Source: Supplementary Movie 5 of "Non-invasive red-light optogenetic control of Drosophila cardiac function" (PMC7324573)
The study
The authors express light-sensitive opsins in the fly heart (24B-GAL4 driver), shine red light (617 nm LED) on intact animals at several developmental stages, and image the heart at the same time by optical coherence microscopy (OCM), without surgery.

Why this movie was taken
It is the larval example from flies expressing the opsin NpHR (halorhodopsin; UAS-NpHR; 24B-GAL4). Continuous red light covering the whole heart tube is given once, for 10 s, after about 10 s without light; it is then switched off. No light-on marker is visible in the frames checked. Top panel: label-free greyscale OCM cross-section at the larval heart (posterior segments), where brightness is back-reflected near-infrared light, not fluorescence; scale bars 20 µm. Bottom panel: plot of "Dimension-Z (µm)", apparently the heart's size along the depth axis, against time in seconds, drawn as the movie runs; a red marker appears to show the current point. The time axis runs from 0 to about 31.5 s. OCM was acquired at about 130 frames/s; the movie has fewer distinct frames.

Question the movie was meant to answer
Does red light change the beating of the NpHR larval heart, and if so how and when?

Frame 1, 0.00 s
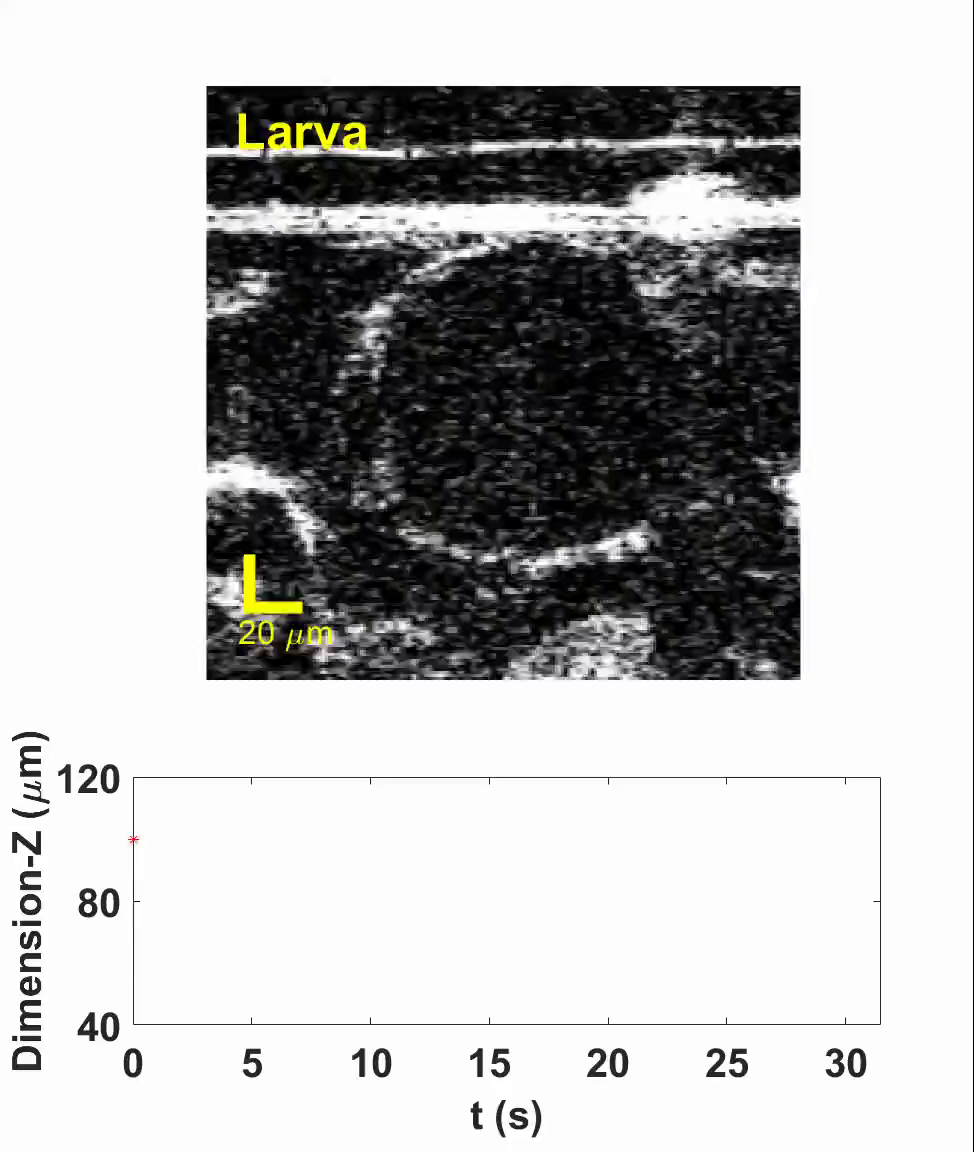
The larval heart is the wide posterior part of the dorsal vessel, a tube one cell layer thick that pumps hemolymph forward through an open circulation. Here it is cut across, just under the dorsal cuticle: its thin muscular wall scatters light and shows as a broken arc on one flank and along the ventral side, while the hemolymph-filled lumen scatters little and stays dark. The opposite flank is barely resolved, probably because steep walls send little light back.

In other work, the larval beat is myogenic (PMC4758921): pacemaker activity, usually at the posterior end, spreads between coupled cardiomyocytes, calcium enters, and circular myofibrils squeeze the lumen. Elastic recoil and the suspending alary muscles help reopen it. NpHR is a light-driven pump that carries chloride into the cell. Red light should therefore hyperpolarize the cardiomyocytes and hold them below firing threshold, so the test is whether the beat slows or stops, and whether it returns in darkness. 24B-GAL4 also drives expression in other muscles; driven this way, the pump hyperpolarizes larval body-wall muscle as well (PMC6789470), so body-wall effects are possible.

By the protocol, the heart is now in its unlit baseline. The lumen is wide open, with the plot starting near 100 µm, so the heart is well filled. A single frame cannot show whether it is still relaxing or has begun to contract, so rhythm and systolic size remain to be seen.

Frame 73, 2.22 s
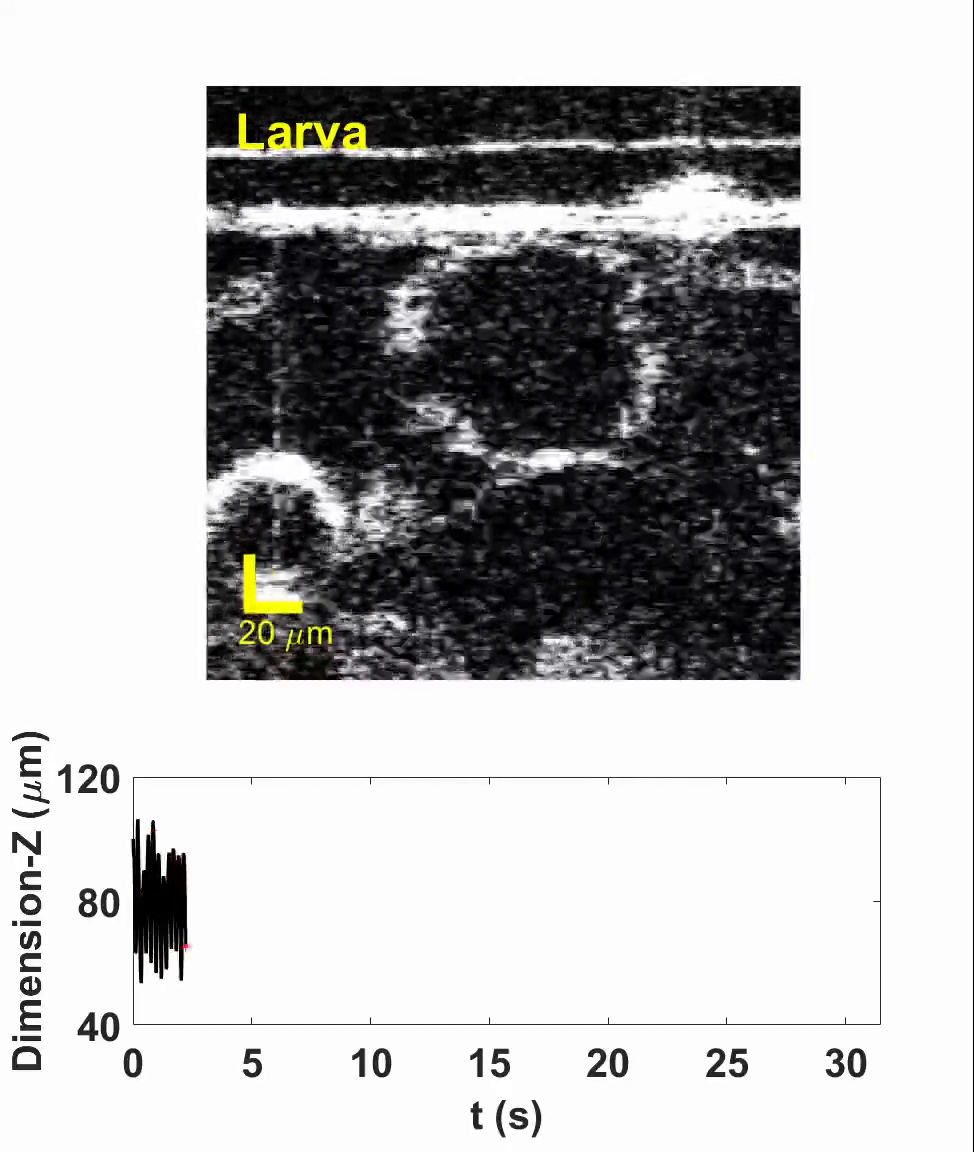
The unlit heart is beating fast and strongly, so its pacemaker and contractile machinery are working before any red light is due. Depth swings between roughly 55 and 105 µm at about 4.7 beats per second, with fairly regular timing but variable amplitude.

The cardiomyocytes at systole pull the tube into a small ring, as at 2.22 s (depth near 65 µm). Both flanks now show, and the wall looks thicker, as expected when a thin muscular wall shortens around its circumference. At other moments the lumen is shallow but very wide, with its dorsolateral corner drawn out sideways. Depth therefore does not map simply onto lumen area. Recoil and alary-muscle tension probably widen the tube first, and filling then deepens it.

The opening frame was narrower than the widest states here, and depth fell straight after it, from about 100 to 65 µm. The heart was therefore probably in early systole then, with its flanks already drawing in.

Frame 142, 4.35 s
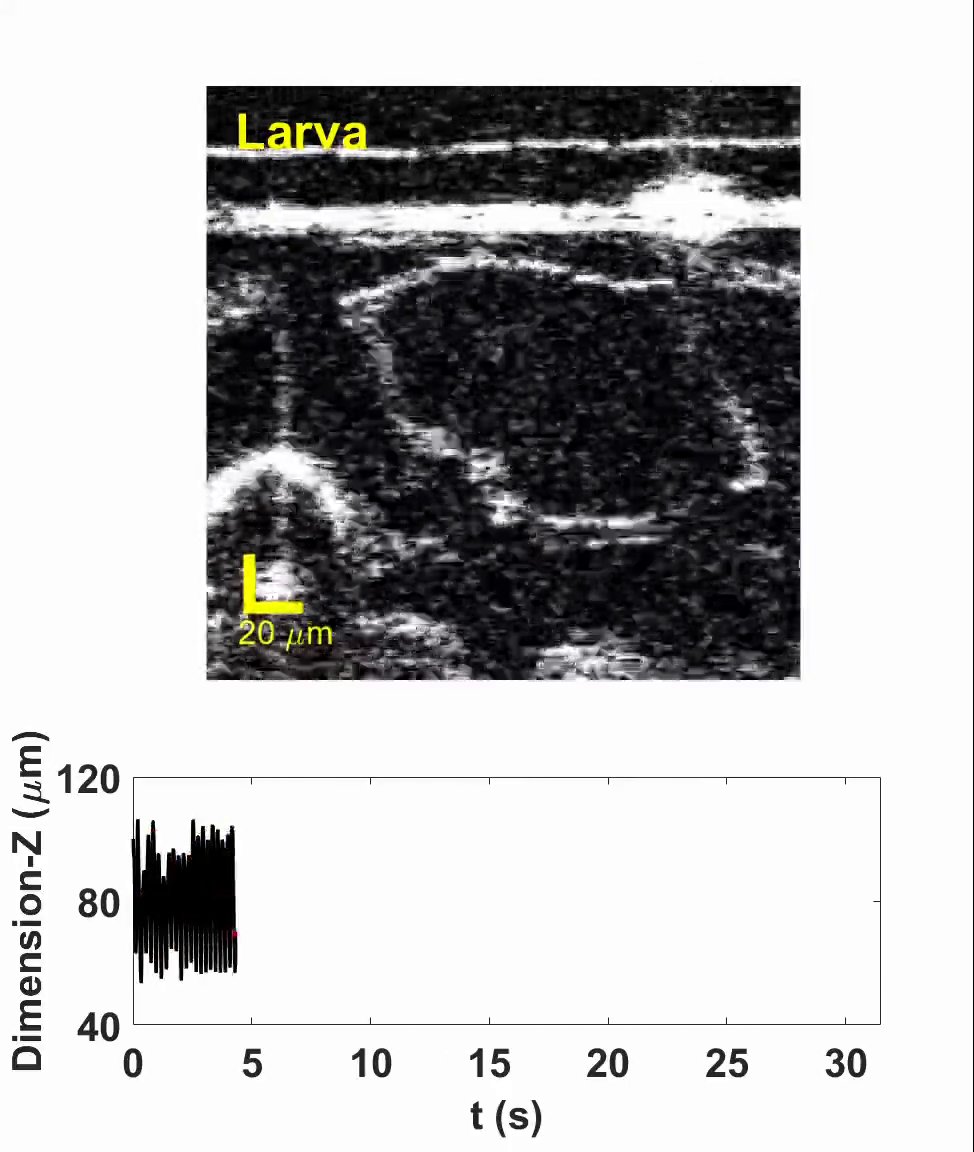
The heart is still beating in darkness and has become steadier: depth now swings regularly between about 57 and 101-106 µm, still at roughly 4-5 beats per second. Diastolic depth has recovered from the shallower beats before 2.2 s, which probably reflects better filling, though a slight shift of the imaged section could also do this.

The cardiomyocytes appear to take different shapes while contracting and relaxing. At 2.22 s the depth was about 65 µm and falling, and the tube was a compact ring; that was probably late contraction, not end-systole, since the troughs go lower. Now, at nearly the same depth but apparently just past a trough, the tube is wide and angular with a thin, taut wall. At full depth, near 2.9 s, it was large and round. This supports sideways opening before deepening. The drawn-out corners probably mark the pull of alary muscles or other lateral attachments, though these views come from different beats.

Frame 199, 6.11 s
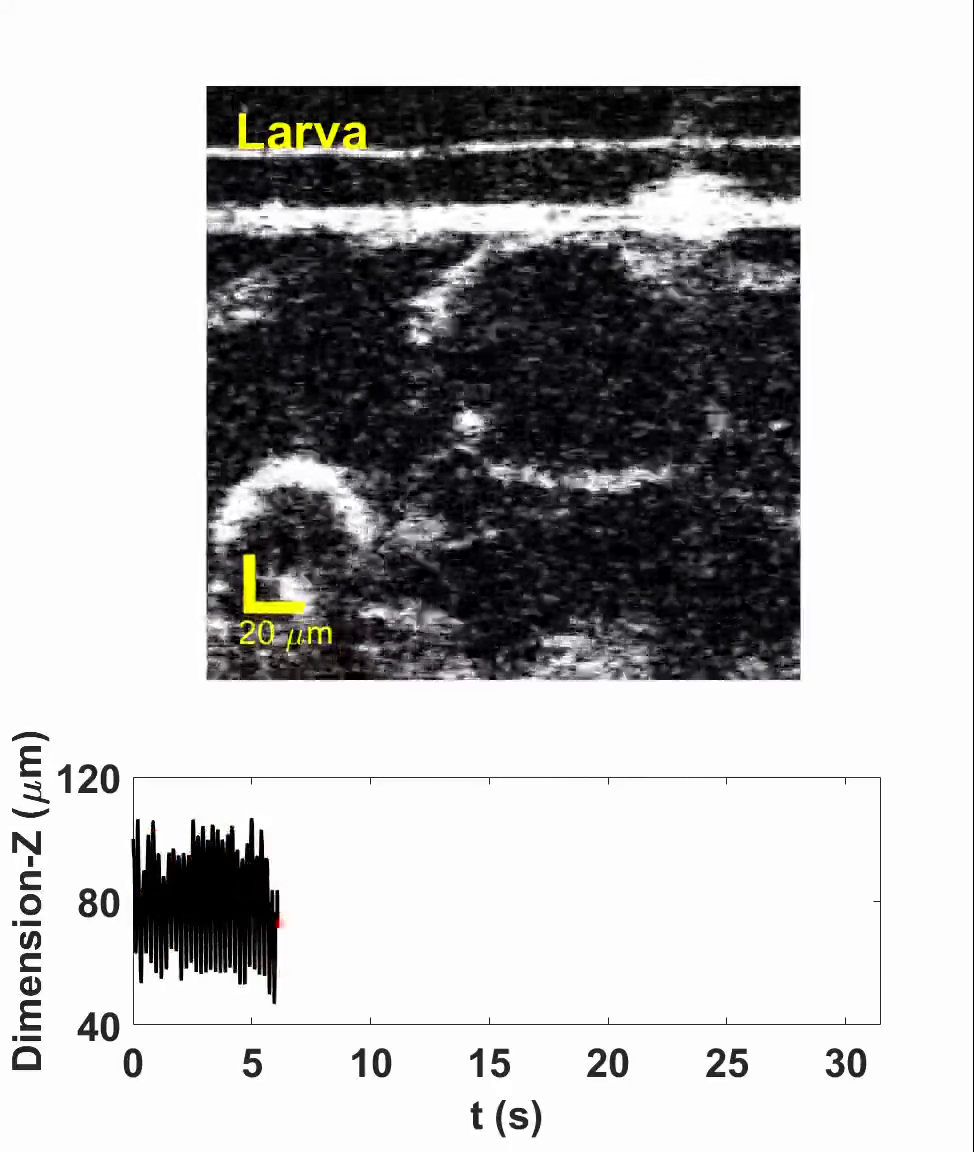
The heart keeps beating rapidly in darkness, but its last few beats have become shallower at diastole. Depth first swung between about 53 and 106 µm. From about 5.6 s the peaks fell to roughly 83 µm and the troughs to about 47 µm, so the whole range has shifted down. By the protocol the light is still off, so this is probably spontaneous variation, and a later dip of this size could not by itself be credited to NpHR. Poorer filling could explain it, as could body-wall tension flattening the tube or a shift of the imaged section. Lumen area may not have fallen equally.

The cardiomyocytes again give the tube different shapes at one depth. At 5.81 s (about 75 µm, just after a trough) it was very wide with a drawn-out corner. At 6.11 s (about 73 µm, falling from a peak) the flank has moved in, leaving a compact lumen. This strengthens the idea of sideways opening before deepening.

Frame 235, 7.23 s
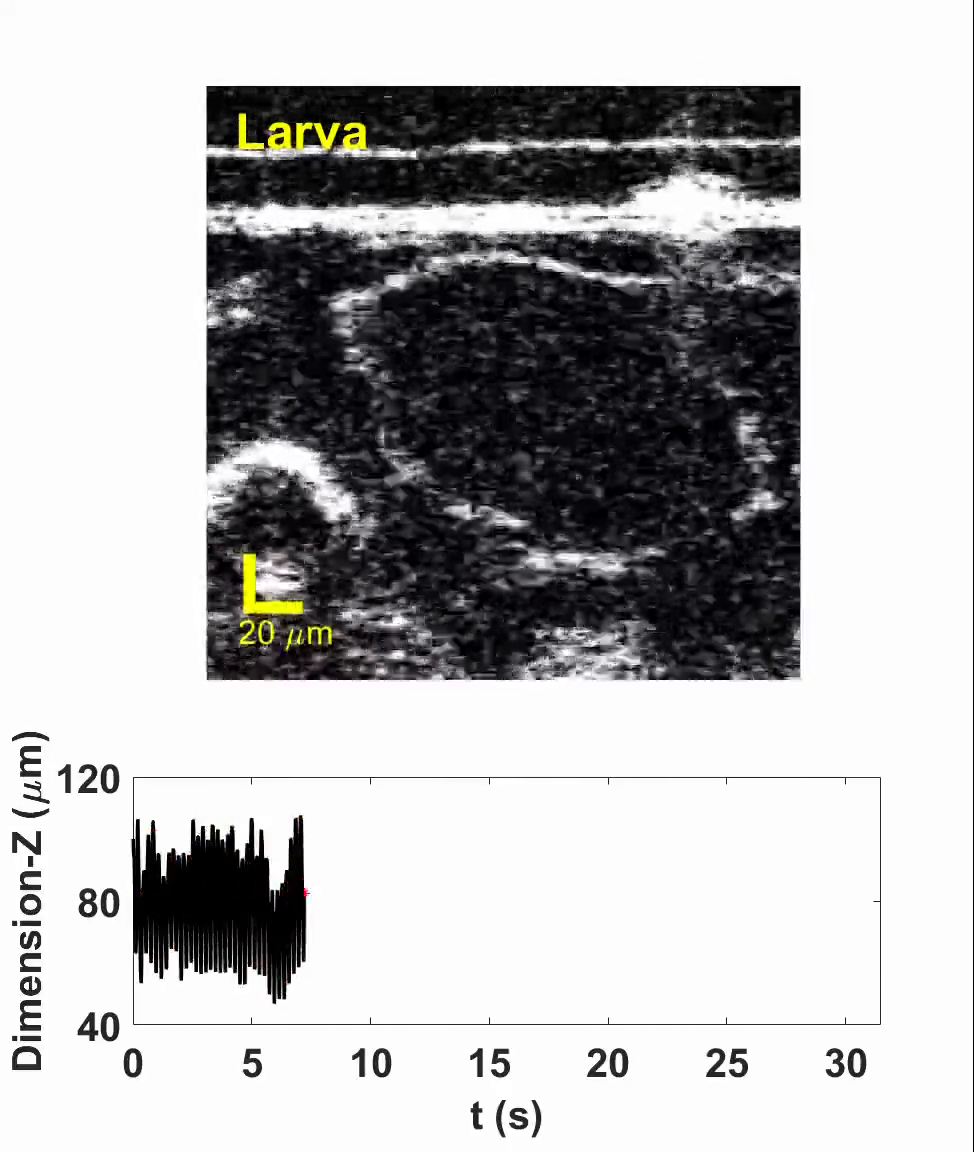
The heart has recovered unaided from its shallow spell while still, by protocol, in darkness. Over about five beats in 1.1 s, diastolic peaks climbed from roughly 83 to 107 µm and troughs from about 48 to 60 µm, with no clear change in rate. The pacemaker therefore seems to have kept firing, with the change in mechanical loading or filling.

The lumen's flank swings out almost as far in the shallow beats as in the deep ones, to within about 5 µm, while peak depth changes by about 24 µm. The spell thus cost the heart depth far more than width. Poorer filling followed by refilling could do this, and so could tissue or body-wall tension pressing the tube flatter and then releasing it. A shifted section remains possible: the neighbouring bright arc, probably an air-filled dorsal tracheal trunk, also moved slightly away, perhaps pushed by the swelling heart.

At 7.23 s the tube is reopening after a trough. Its depth is only about 81 µm, yet the flank is already near its outer limit, which fits sideways opening before deepening. NpHR remains untested; the baseline includes reversible amplitude dips lasting about a second.

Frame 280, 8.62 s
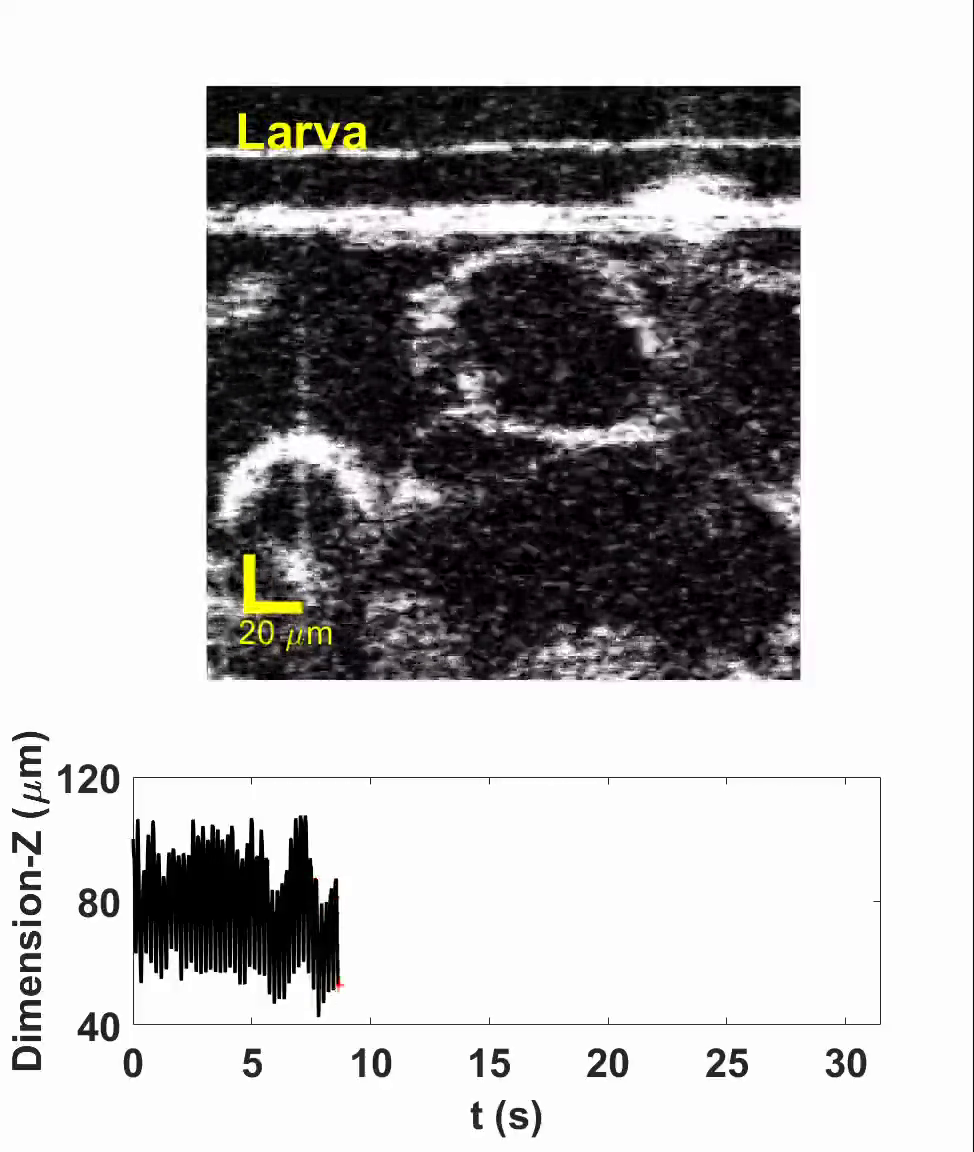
The heart, still in darkness by protocol, enters a second shallow spell without an obvious change in beat rate. Diastolic peaks fall from about 107 to 79 µm, then partly recover to 87 µm; troughs reach about 43 µm before returning near 51 µm. The two lowest troughs are about 1.9 s apart, so the loading change recurs, though two dips do not establish a rhythm. Fractional shortening stays roughly 40-50%, which points to altered filling or position more than failing contraction.

The cardiomyocytes go from a wide, angular tube just after the lowest trough (7.91 s) to a small, thick-walled ring near end-systole (8.62 s, about 53 µm). These views come from successive beats, not one slow contraction. As the tube shrinks, the probable trachea moves inward and a thin strand appears beneath the heart, running toward it. The strand may be an alary muscle or pericardial connective tissue, so contraction may tug on neighbouring tissue.

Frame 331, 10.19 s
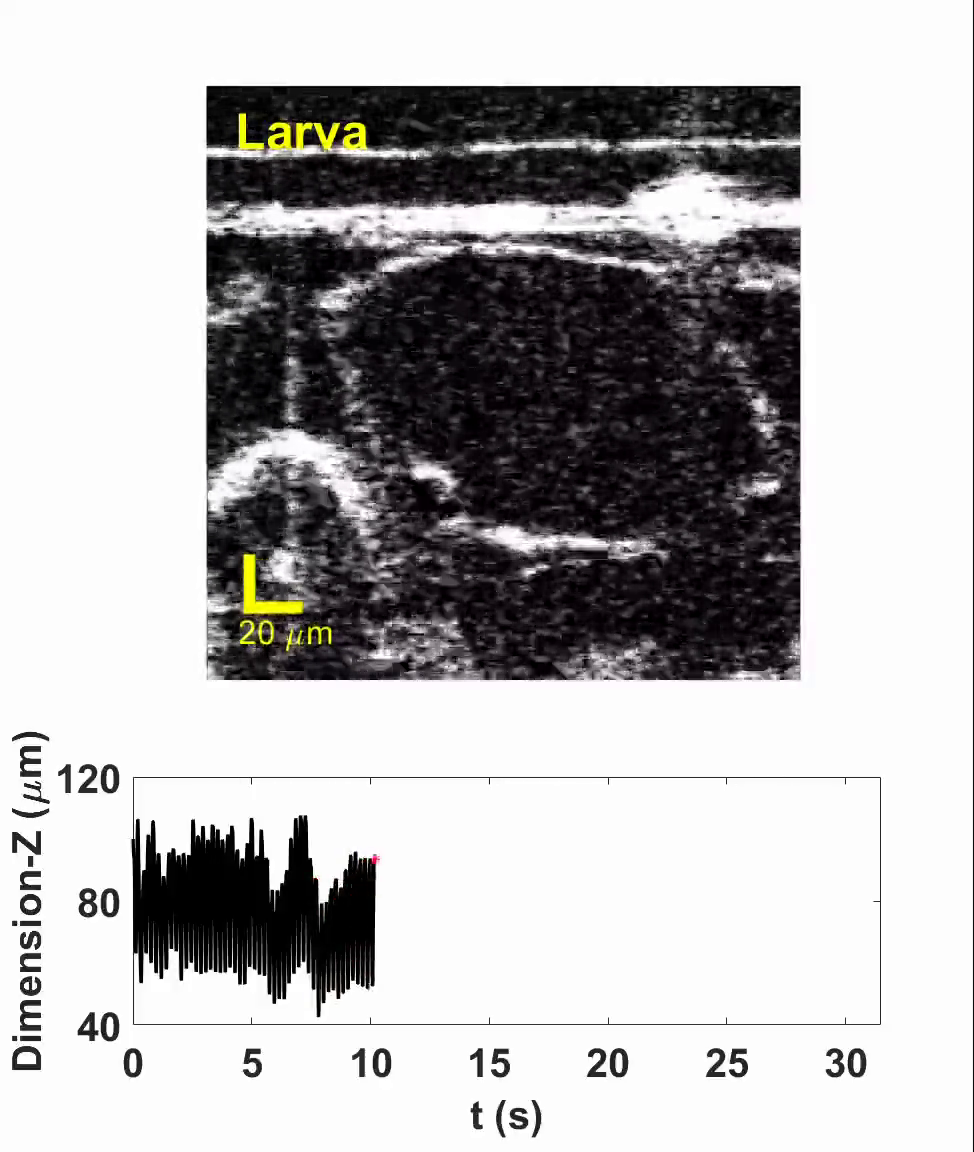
The heart has partly recovered from its second shallow spell and keeps beating in darkness at an unchanged rate, about 4.8 beats per second. Diastolic peaks rose from about 87 to 96 µm, then settled near 94; troughs stayed around 50-55 µm. The latest beat reopened the lumen to about 94 µm. About 10 s have passed, but no light marker has appeared, so this open frame is ordinary filling and not arrest.

The wall's shape now suggests a fuller beat cycle, pieced together from different beats. The tube is wide and angular at about 65 µm (8.89 s), wide and deeper at 81-94 µm, rounder and narrower at the 96 µm peak (9.39 s), then compact at about 76 µm (9.67 s). Circumferential shortening probably begins by drawing in the flanks, rounding the tube before its depth falls. If so, peak depth partly reflects early systole, and the widest state just before it is nearer full diastole, refining my earlier use of depth peaks as diastolic size.

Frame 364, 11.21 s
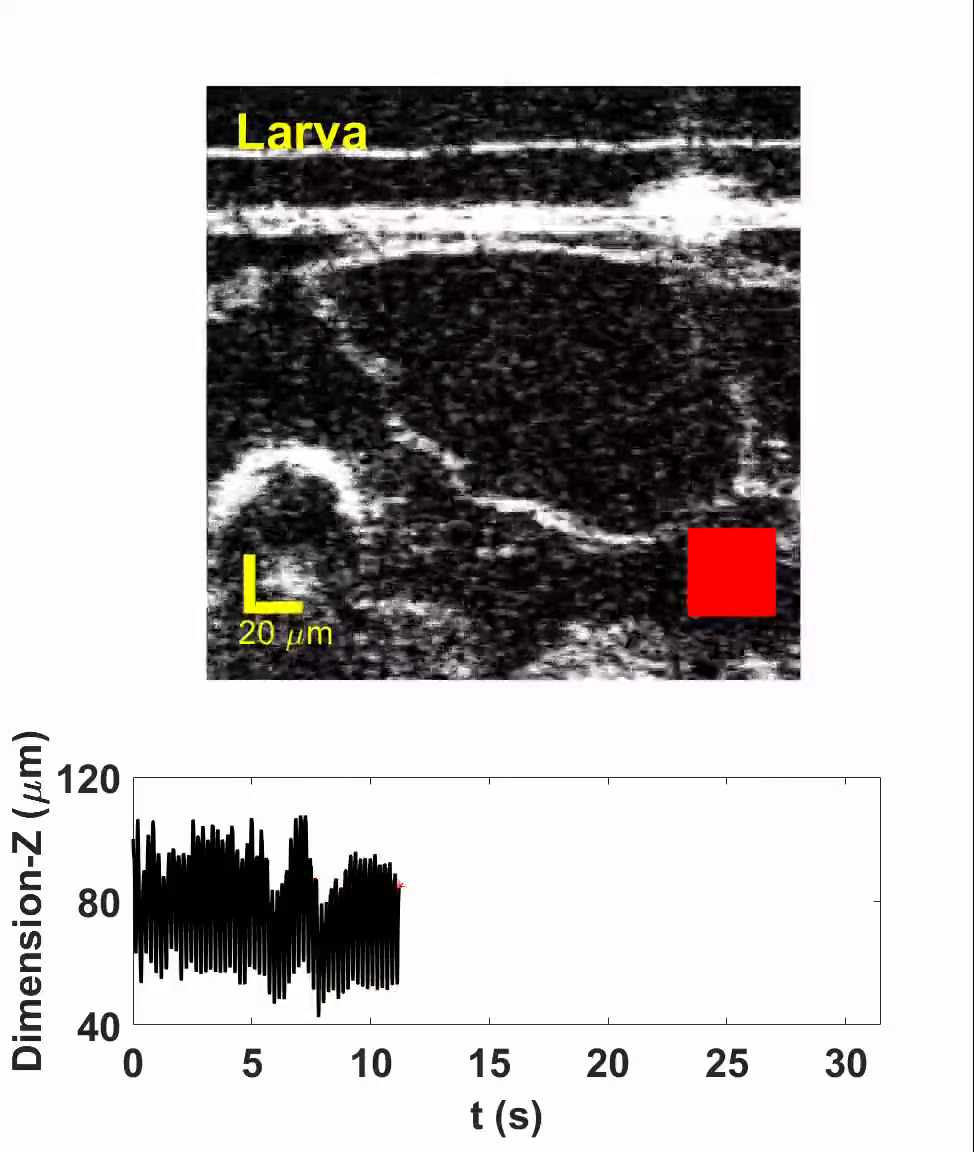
The heart beat at an unchanged rate, about 4.8 beats per second, until the light came on. A solid square, which appears to be the light-on marker, is absent at 11.12 s and present by 11.18 s, so nearly all of this interval belongs to the dark baseline. Depth peaks drifted from about 94 to 88 µm while troughs stayed near 52-53 µm, so this slight decline began before illumination and cannot be credited to NpHR.

At 11.21 s the cardiomyocytes have just let the tube reopen from a trough to about 85 µm. Its wide roof, drawn-out dorsolateral corner and slanting flank match the relaxing shape seen in earlier beats. If NpHR is now pumping chloride inward, hyperpolarization should prevent the next contraction and leave the heart relaxed. Less than one beat period of light has elapsed, so this open lumen could equally be ordinary diastole. The test is whether another systole follows.

